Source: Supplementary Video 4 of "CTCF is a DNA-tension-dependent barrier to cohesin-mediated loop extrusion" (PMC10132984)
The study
The authors image single purified human CTCF and cohesin molecules on DNA in flow cells, without cells, to test how CTCF affects cohesin that diffuses along DNA or extrudes it into loops.

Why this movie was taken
It is one example from the loop-extrusion assay without buffer flow. A 31.8 kb DNA with one CTCF site is tethered at both ends; CTCF and cohesin from HeLa cells, recombinant NIPBL–MAU2 and ATP are added, at 37 °C. Red: DNA (Sytox Orange); a loop is a bright spot whose intensity reports its size. Cyan: CTCF (JF646). Left: cartoons, side and top views, not to scale; the arrow is CTCF, its tip the N-terminal side; in the top view, dot diameter represents loop size. Beside them: small images of DNA, CTCF and merge. Right: their kymographs, shown complete from the first frame. Below: loop size (red), loop–CTCF distance (white) and positions (loop red, CTCF cyan). Frames 0.4 s apart; printed clock 0–71.6 s. Scale-bar length is not stated for the movie.

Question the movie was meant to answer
How do the size and position of a cohesin-extruded loop change over time relative to CTCF?

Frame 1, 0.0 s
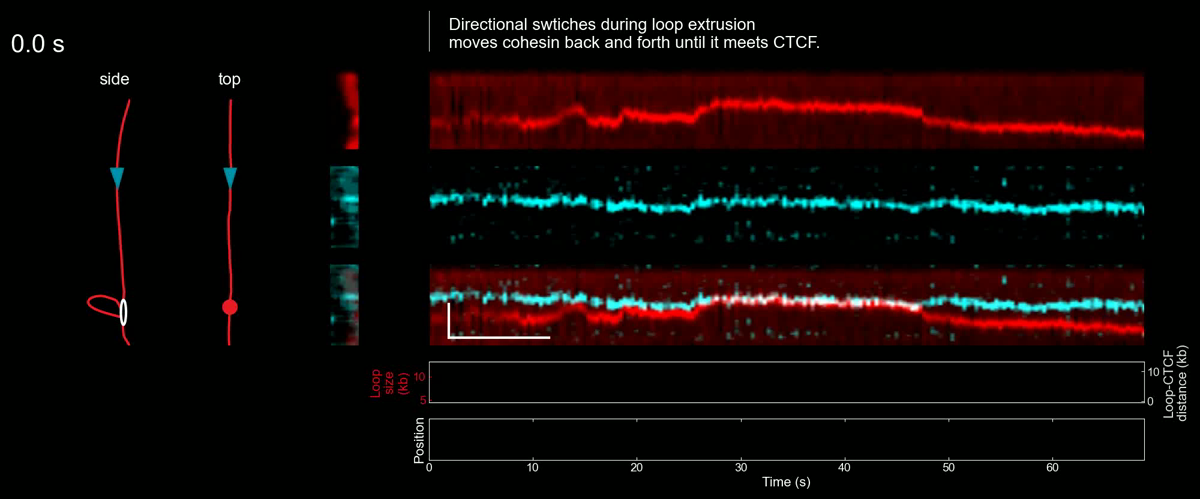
A single 31.8 kb DNA, tethered at both ends, carries CTCF and a small loop that cohesin is presumably holding. Cohesin itself carries no visible label here, so its location is inferred from the loop, where extra DNA concentrates the Sytox Orange signal. Cohesin is an ATPase of the SMC family. With NIPBL–MAU2 and ATP, it reels flanking DNA into a growing loop, in earlier single-molecule work at up to about a kilobase per second. Because the ends are fixed, loop growth uses up slack and raises tension, and even weak tension can stall cohesin. CTCF sits at its recognition site; in cells its N-terminal side, which binds cohesin, marks loop boundaries in an orientation-dependent way. The experiment asks how loop size and position change relative to CTCF, and so whether an encounter alters extrusion.

At 0 s the loop and CTCF are apart. The cartoon places the loop near one tether, facing CTCF's N-terminal side, with several kilobases probably between them. The start of the kymograph agrees: the loop signal is faint and lies away from the CTCF track, so CTCF is not yet in a position to act on this cohesin. The size and distance traces are still empty, so neither growth nor direction can be read from them yet.

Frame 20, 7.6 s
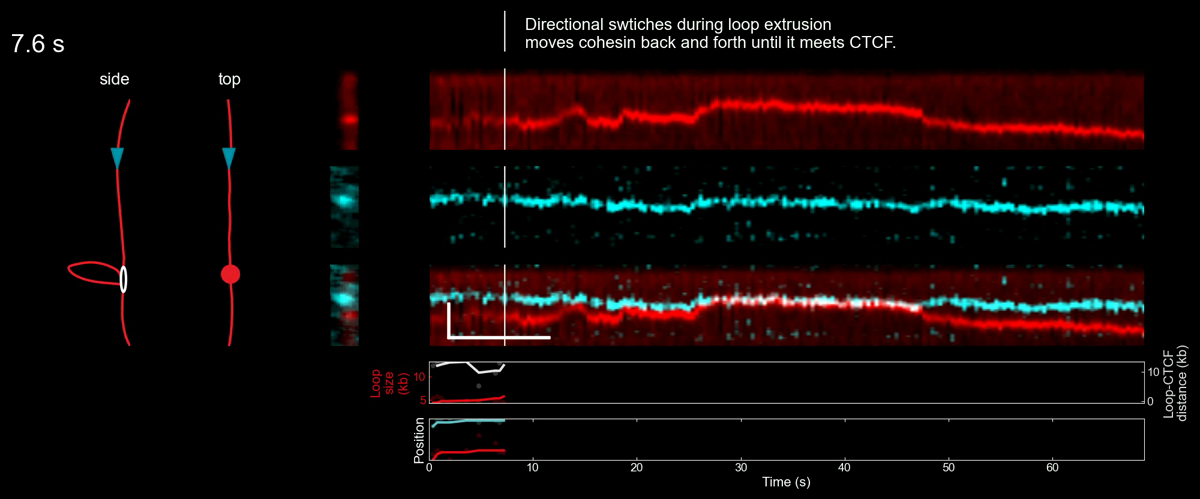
Cohesin has begun to enlarge its loop, but slowly, and it has not come closer to CTCF. The size trace stays near 5 kb for the first few seconds, then creeps up to about 6 kb. That is far below cohesin's top speed of about 1 kb/s, so this may be a hesitant start. The DNA now concentrates into a more distinct spot, which fits growth, although a change this small is near the measurement noise.

The loop–CTCF gap, now measured, is about 10–13 kb, more than the "several kilobases" I guessed earlier. It dips near 5 s and recovers, beside scattered outlying points, so I would not call that an approach followed by a reversal. The early shift of loop and CTCF together probably reflects movement of the slack DNA or trace smoothing rather than cohesin translocating. If cohesin were reeling in mainly the CTCF-side DNA, the gap should shrink steadily; it does not, so which side feeds the loop remains unresolved.

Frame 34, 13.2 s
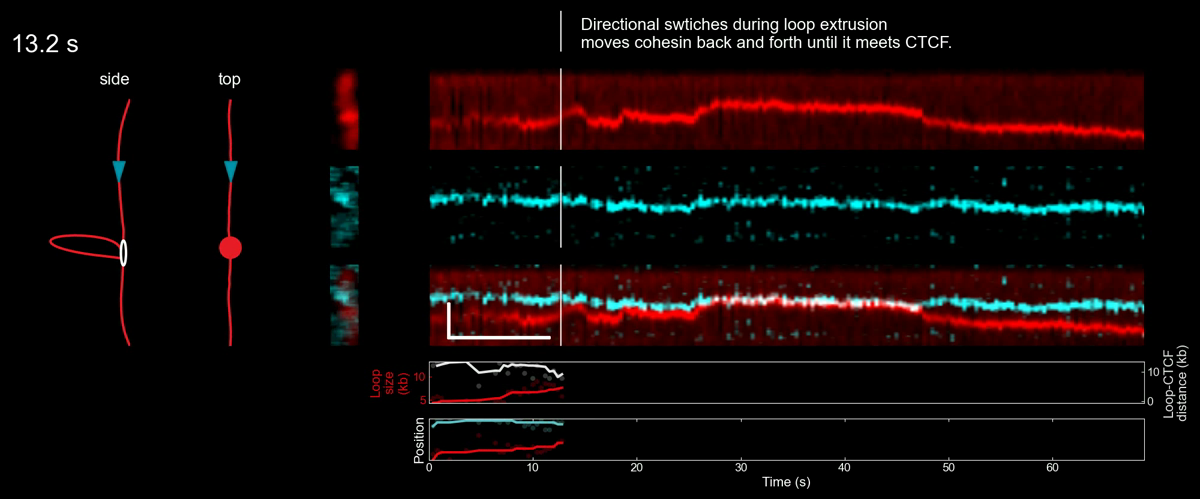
Cohesin enlarges its loop in a burst, then moves toward CTCF while the loop loses DNA again. The drawn size curve climbs smoothly from about 6 to 8 kb, but it is heavily smoothed. The individual points rise from about 5 kb near 7 s to 8–9 kb by 10–12 s, and the loop's Sytox Orange signal grows in step. That is roughly 1 kb/s, close to cohesin's known rate of 0.5–1 kb/s [PMC10132971].

The gap stays near 12 kb during the burst. The arm between loop and nearer tether loses signal while the CTCF-side arm holds steady, so cohesin is probably reeling in DNA from the tether side.

From about 11–12 s the loop moves toward CTCF, and by 13.2 s the gap has fallen to about 6–7 kb. The loop dims at the same time, with points near 5–6 kb, while the tether arm regains signal. If cohesin were only reeling in CTCF-side DNA, the loop should grow. DNA probably slips out of the loop on the tether side, whether or not cohesin also switches reeling direction as the authors' caption proposes. CTCF is still kilobases away, so contact with it cannot explain the loss.

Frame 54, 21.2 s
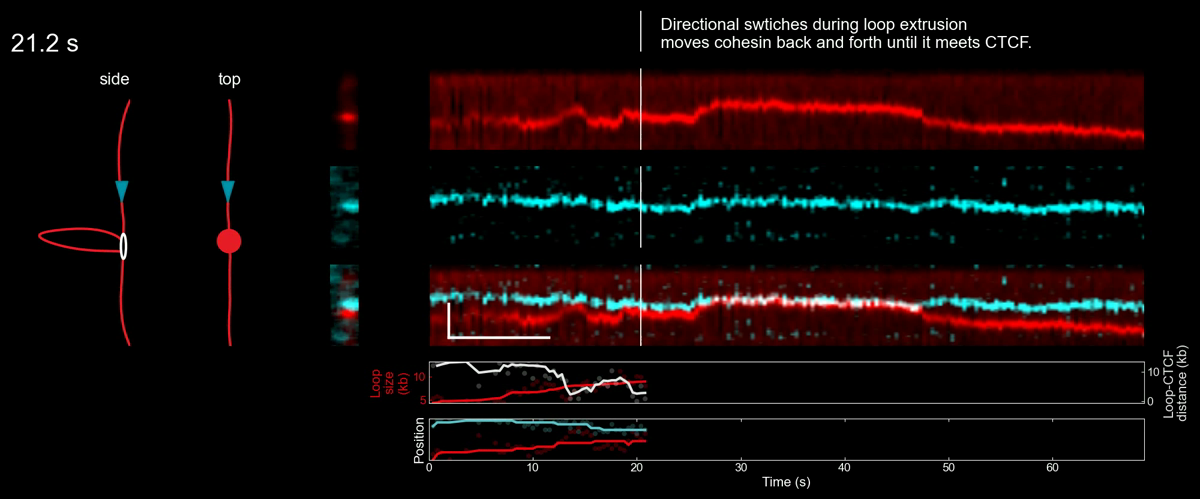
Cohesin moves back and forth near CTCF, losing DNA from its loop on the first approach and regaining it on the retreat. Individual gap points come to about 1–3 kb at 14–15 s, when the loop is still small after its loss. The tether arm is longer and holds more DNA, so this approach fits DNA passing out on the tether side better than simple reeling toward CTCF.

Between about 15 and 16 s cohesin swings away. The loop then regrows to about 10 kb by 18–19 s, roughly 1 kb/s; the drawn curve, smoothed from about 8 to 9 kb, misses both the loss and this burst. The tether arm shortens and dims during the regrowth while the CTCF-side arm does not, so cohesin is probably reeling in tether-side DNA. This is the clearest support so far for the directional switching in the caption.

Near 19 s the loop jumps back toward CTCF within about a second, with only a brief dip in its signal, and stays about 3 kb away. CTCF shifts toward the loop before this jump, probably carried at its site as the tether side is shortened. Neither approach has yet produced a lasting association.

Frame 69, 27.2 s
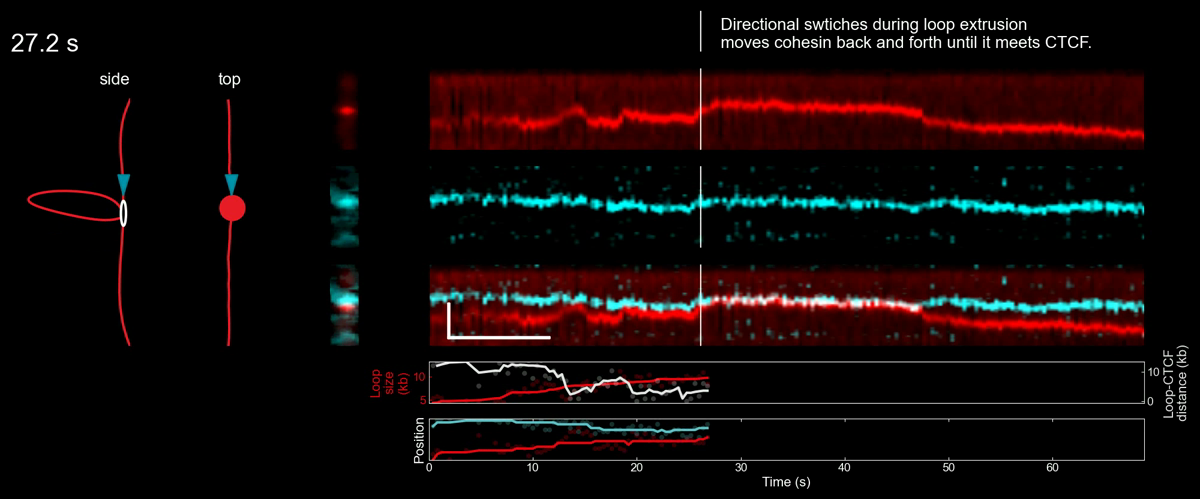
Cohesin is now closing on CTCF from the N-terminal side, the orientation that stops cohesin in cells, but has not quite reached it. For about 5 s the loop stays a few kilobases short; a dip in the gap to about 1–2 kb near 24.5 s is too brief to call contact. From about 26.4 s the loop moves quickly toward CTCF. At 27.2 s the loop and CTCF signals touch but their centres remain apart, in keeping with a gap of about 3 kb.

The smoothed loop size rises from about 9 to 10 kb, no slower than just before, and the spot's signal shows no added growth during the final move. Instead the CTCF-side arm loses DNA signal while the arm on the tether side gains a similar amount. Cohesin therefore seems to pass DNA from one side to the other, by slipping or by reeling on one side while releasing on the other. Reeling in CTCF-side DNA alone, the simplest reading of the caption, would enlarge the loop and leave the tether arm's DNA unchanged. CTCF swings away from that tether at the same time, as expected if the arm gains DNA. Whether CTCF captures cohesin depends on how long they stay together.

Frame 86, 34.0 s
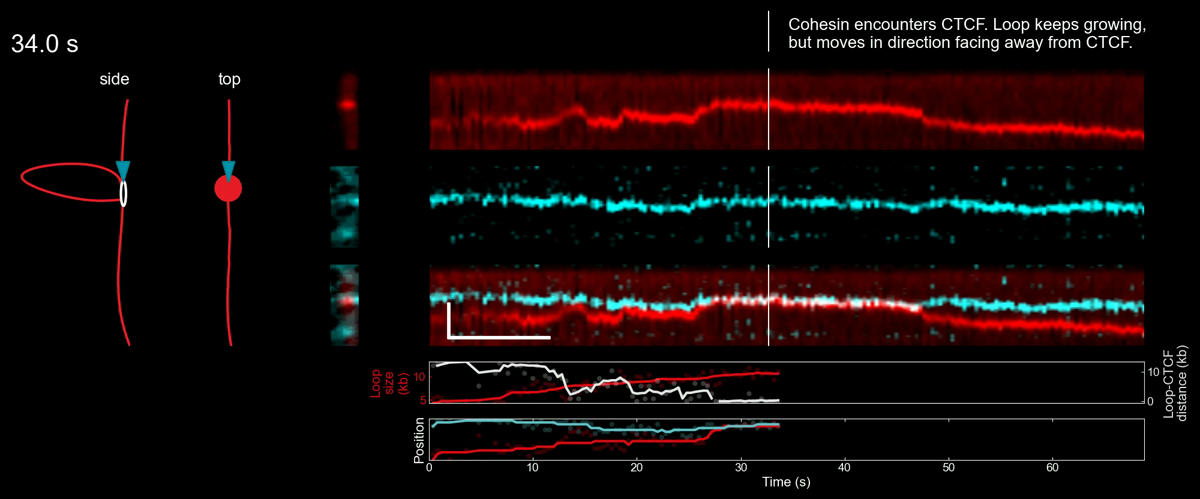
Cohesin has now stayed at CTCF for about 6 s, which suggests that CTCF's N-terminal side is holding it rather than that it is just passing by. The loop–CTCF gap drops to nearly zero by about 28 s and stays there, unlike the earlier approaches, which stopped short or reversed. Resolution still prevents the overlap from proving binding.

On arrival, at about 27.5–28 s, the loop dims for a few frames, with points near 8.5 kb, as if some DNA slips out at the end of the approach; it then recovers. The encounter has not stopped extrusion outright. The smoothed size creeps from about 10 to 11 kb, roughly 0.1 kb/s, and begins to level off. With no measurable DNA left between cohesin and CTCF, the new DNA probably comes from the far side, as the caption says. CTCF may thus block only one direction of reeling. The joint position shows no clear shift away from CTCF yet, so this direction is inferred from growth at zero gap. Rising tension could explain the slow growth as well as CTCF.

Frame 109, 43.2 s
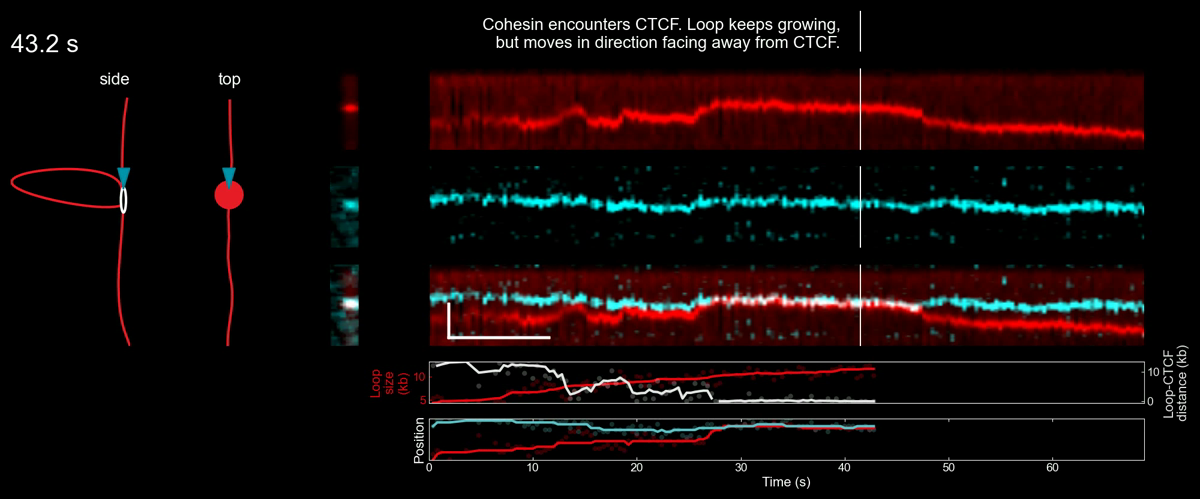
Cohesin remains held at CTCF's N-terminal side while it slowly adds DNA to its loop. The loop–CTCF gap has now stayed near zero for about 15 s, far longer than either earlier approach, which strengthens the case for a lasting association, though overlap still cannot prove direct binding. The loop grows from roughly 10.7 to 11.5–12 kb, about 0.1 kb/s, so CTCF has not switched the motor off.

The direction of reeling now has modest support beyond growth at zero gap. Loop and CTCF drift together, slightly but fairly steadily, toward the tether that CTCF's N-terminus faces. Taking DNA from that arm shortens it, so the fixed ends should pull the whole junction that way, with CTCF carried along on its site. CTCF thus probably acts as a one-sided barrier. The drift is small, however, and motion of the DNA could contribute. Growth is no slower than just before, so rising tension has not yet visibly stalled cohesin.

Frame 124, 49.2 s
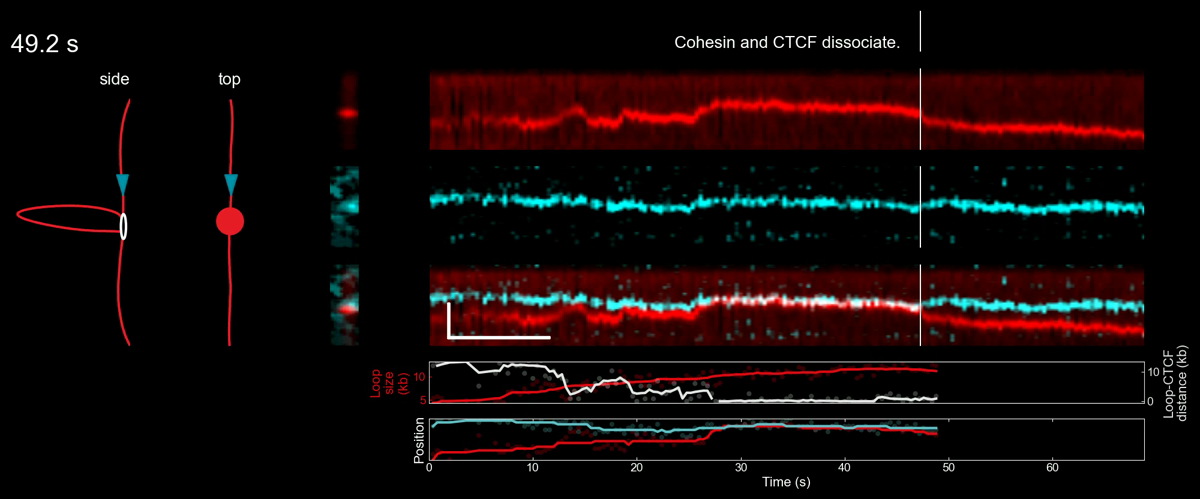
Cohesin stays with CTCF through most of this interval, drawing both toward the tether that CTCF's N-terminus faces, and begins to separate only at the end. The drawn gap rises to about 1 kb from 43 s, but the two signals stay together within resolution until about 49 s, so this small step does not date a release. At 49.2 s the loop has just begun to part from CTCF on the N-terminal side, after an association of roughly 20 s. CTCF's signal persists, so it stays on the DNA.

The joint drift speeds up from about 46 s, and CTCF moves nearly as far as the loop. The arm on the tether side keeps losing DNA signal, and the loop's own signal holds or rises slightly, with points near 12.5 kb just before the end. Cohesin is therefore probably still reeling in far-side DNA slowly, dragging CTCF and its site along, rather than stalled. The drawn curve sags from about 12 to 11 kb, but that is not seen in the individual points or the spot. Pulling on CTCF while shortening the tethered DNA should load the contact; tension may break it, or the contact may simply be short-lived.

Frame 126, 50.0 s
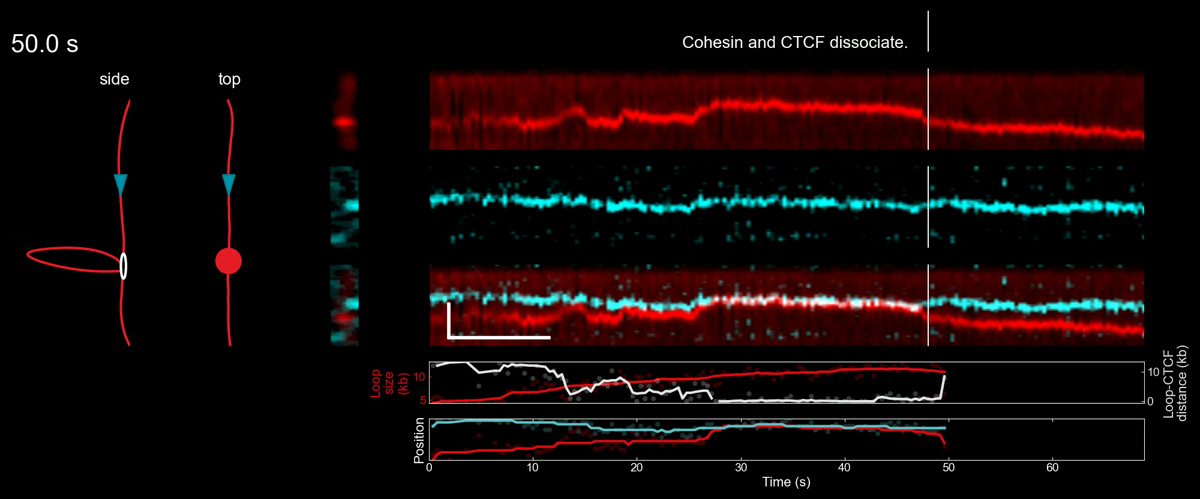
Cohesin now leaves CTCF abruptly, and its loop loses a large part of its DNA at the same moment. Between 49.2 and 49.6 s the loop jumps away on the N-terminal side, and by 50.0 s the gap is about 7–9 kb. This step marks the release. CTCF does not stay level in the images: it moves back the opposite way, away from the tether it had been drawn toward. The DNA parts in both directions, which fits a loaded contact breaking, although DNA returning from the loop would also let CTCF shift back.

The loop's Sytox Orange signal drops by about a third within that one frame, and individual size points fall from about 12 kb to 6–8 kb. The drawn curve falls only to about 10–11 kb because smoothing spreads the step. The loop survives, so cohesin has not fallen off. DNA shed from the loop, several kilobases, can supply perhaps half or more of the new gap; the rest may have passed across from the tether side. The change is faster than cohesin's known reeling, so passive slippage under tension is likely. Another movie from this study also shows a loop shrinking when it parts from CTCF. CTCF had probably been stabilising the loop against this loss.

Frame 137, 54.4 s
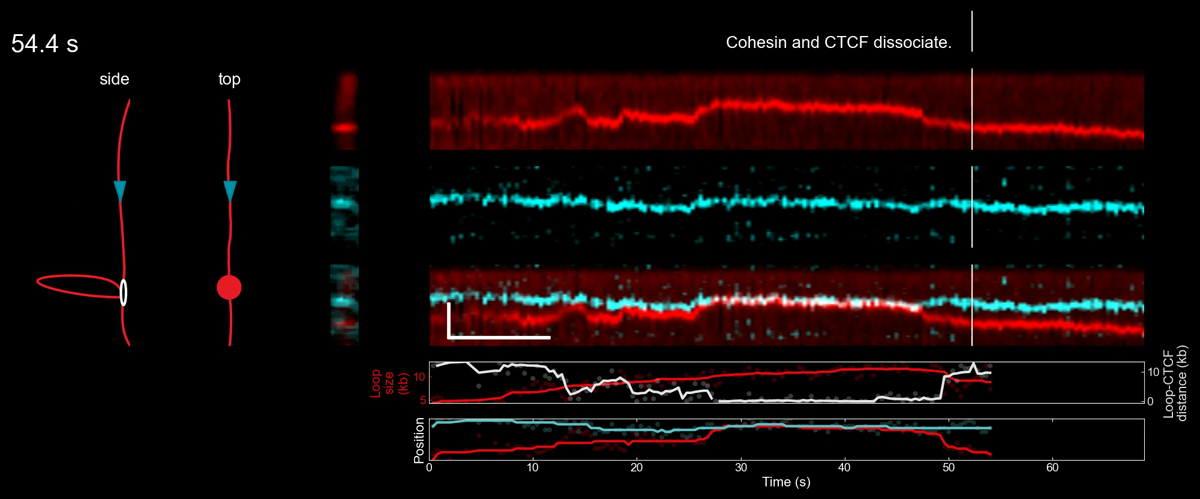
Cohesin keeps a smaller loop after leaving CTCF, then probably begins to rebuild it before the interval ends. Individual points lie at about 6–8 kb until 52 s, below the drawn curve's roughly 9 kb. The spot then brightens again from about 52–53 s, to nearer 9 kb by 54 s. The points scatter widely, so the restart time is approximate.

Partial slippage, probably driven by tension, fits better than cohesin falling off, which would collapse the loop. The lost DNA should ease tension, and this may be what lets the motor restart.

The loop continues toward the tether facing CTCF's N-terminus, and the gap widens to about 10 kb. The tether arm loses DNA signal as the CTCF-side arm gains, mostly before the loop regrows. Cohesin therefore seems to pass DNA across from the tether side, and some of that DNA may feed the regrowth. CTCF moves a little farther away from the loop until about 52 s, then starts to come back. Cohesin itself shows no return toward CTCF.

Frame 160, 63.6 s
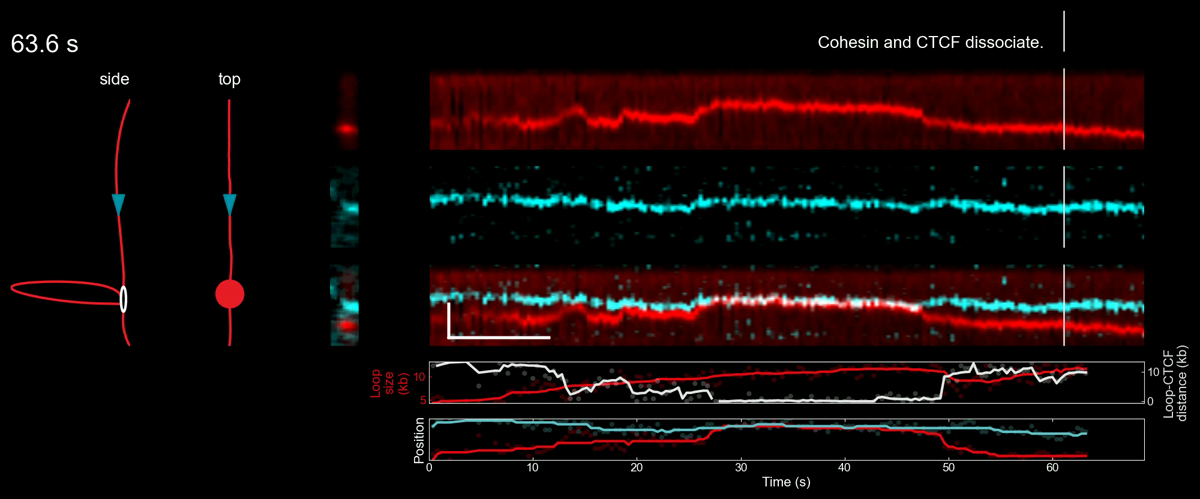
Cohesin continues extruding away from CTCF and rebuilds most of the DNA its loop had lost. The drawn size climbs from about 9 kb to nearly 12 kb by 62 s, roughly 0.3 kb/s, then flattens near its size before release; the spot's signal rises too. Cohesin stayed on the DNA with a working motor, and the earlier slippage probably lowered tension enough to let it grow again. The new flattening near a similar size would fit tension rising once more.

Both arms probably supply the DNA. The loop holds a nearly fixed position between the tethers while it grows, which is expected if the two arms give up DNA in proportion to their lengths; the CTCF-side arm, much the longer, would then give more. The loop–CTCF gap agrees for part of the time: it narrows to about 7–8 kb around 59–61 s as CTCF moves toward the loop. It then reopens to about 10 kb, so a clear directional switch cannot be claimed. Cohesin and CTCF remain well separated, so growth here does not depend on contact.

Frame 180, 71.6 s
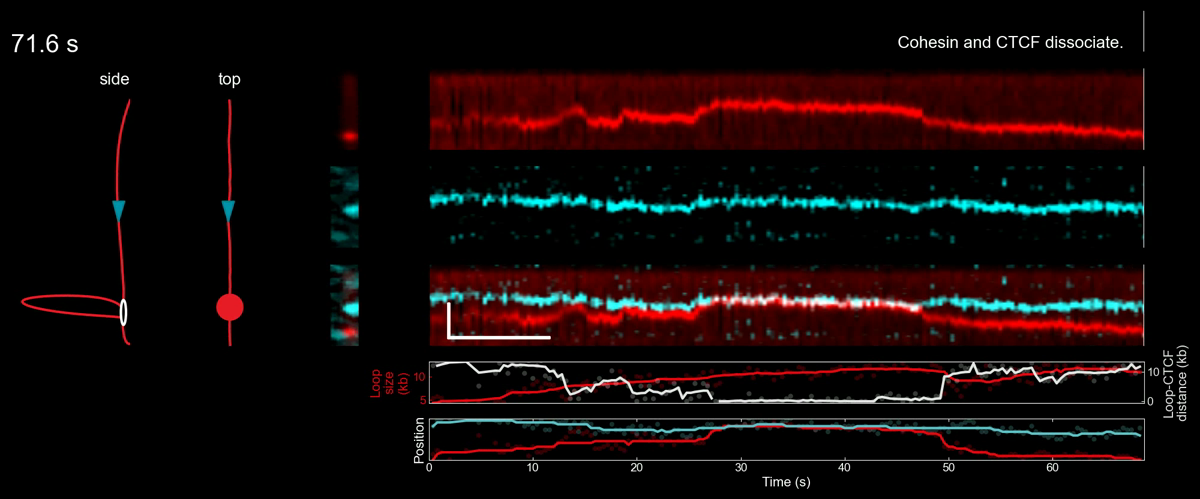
Cohesin stops growing its loop and drifts farther from CTCF until the movie ends. The drawn size levels at nearly 12 kb and ends near 11 kb, close to the size before release. Reaching a similar plateau about 10 kb or more away from CTCF suggests that tension in the tethered DNA, rather than contact with CTCF, now limits extrusion, though tension was not measured. The size and distance traces end near 69 s, so the final seconds rest on the images and kymograph.

The loop–CTCF gap widens from about 10 to 12 kb, and the images show a clear, lasting increase in separation. CTCF stays near its site, so it is the loop that moves, toward the nearer tether, and the short arm on that side loses DNA signal while the CTCF-side arm gains. Cohesin is thus probably passing DNA from the tether side to the CTCF side without net growth, either by slipping or by taking in and releasing DNA equally.

For this molecule, CTCF held cohesin reversibly: the loop survived release, shrank and regrew, but did not return to CTCF.

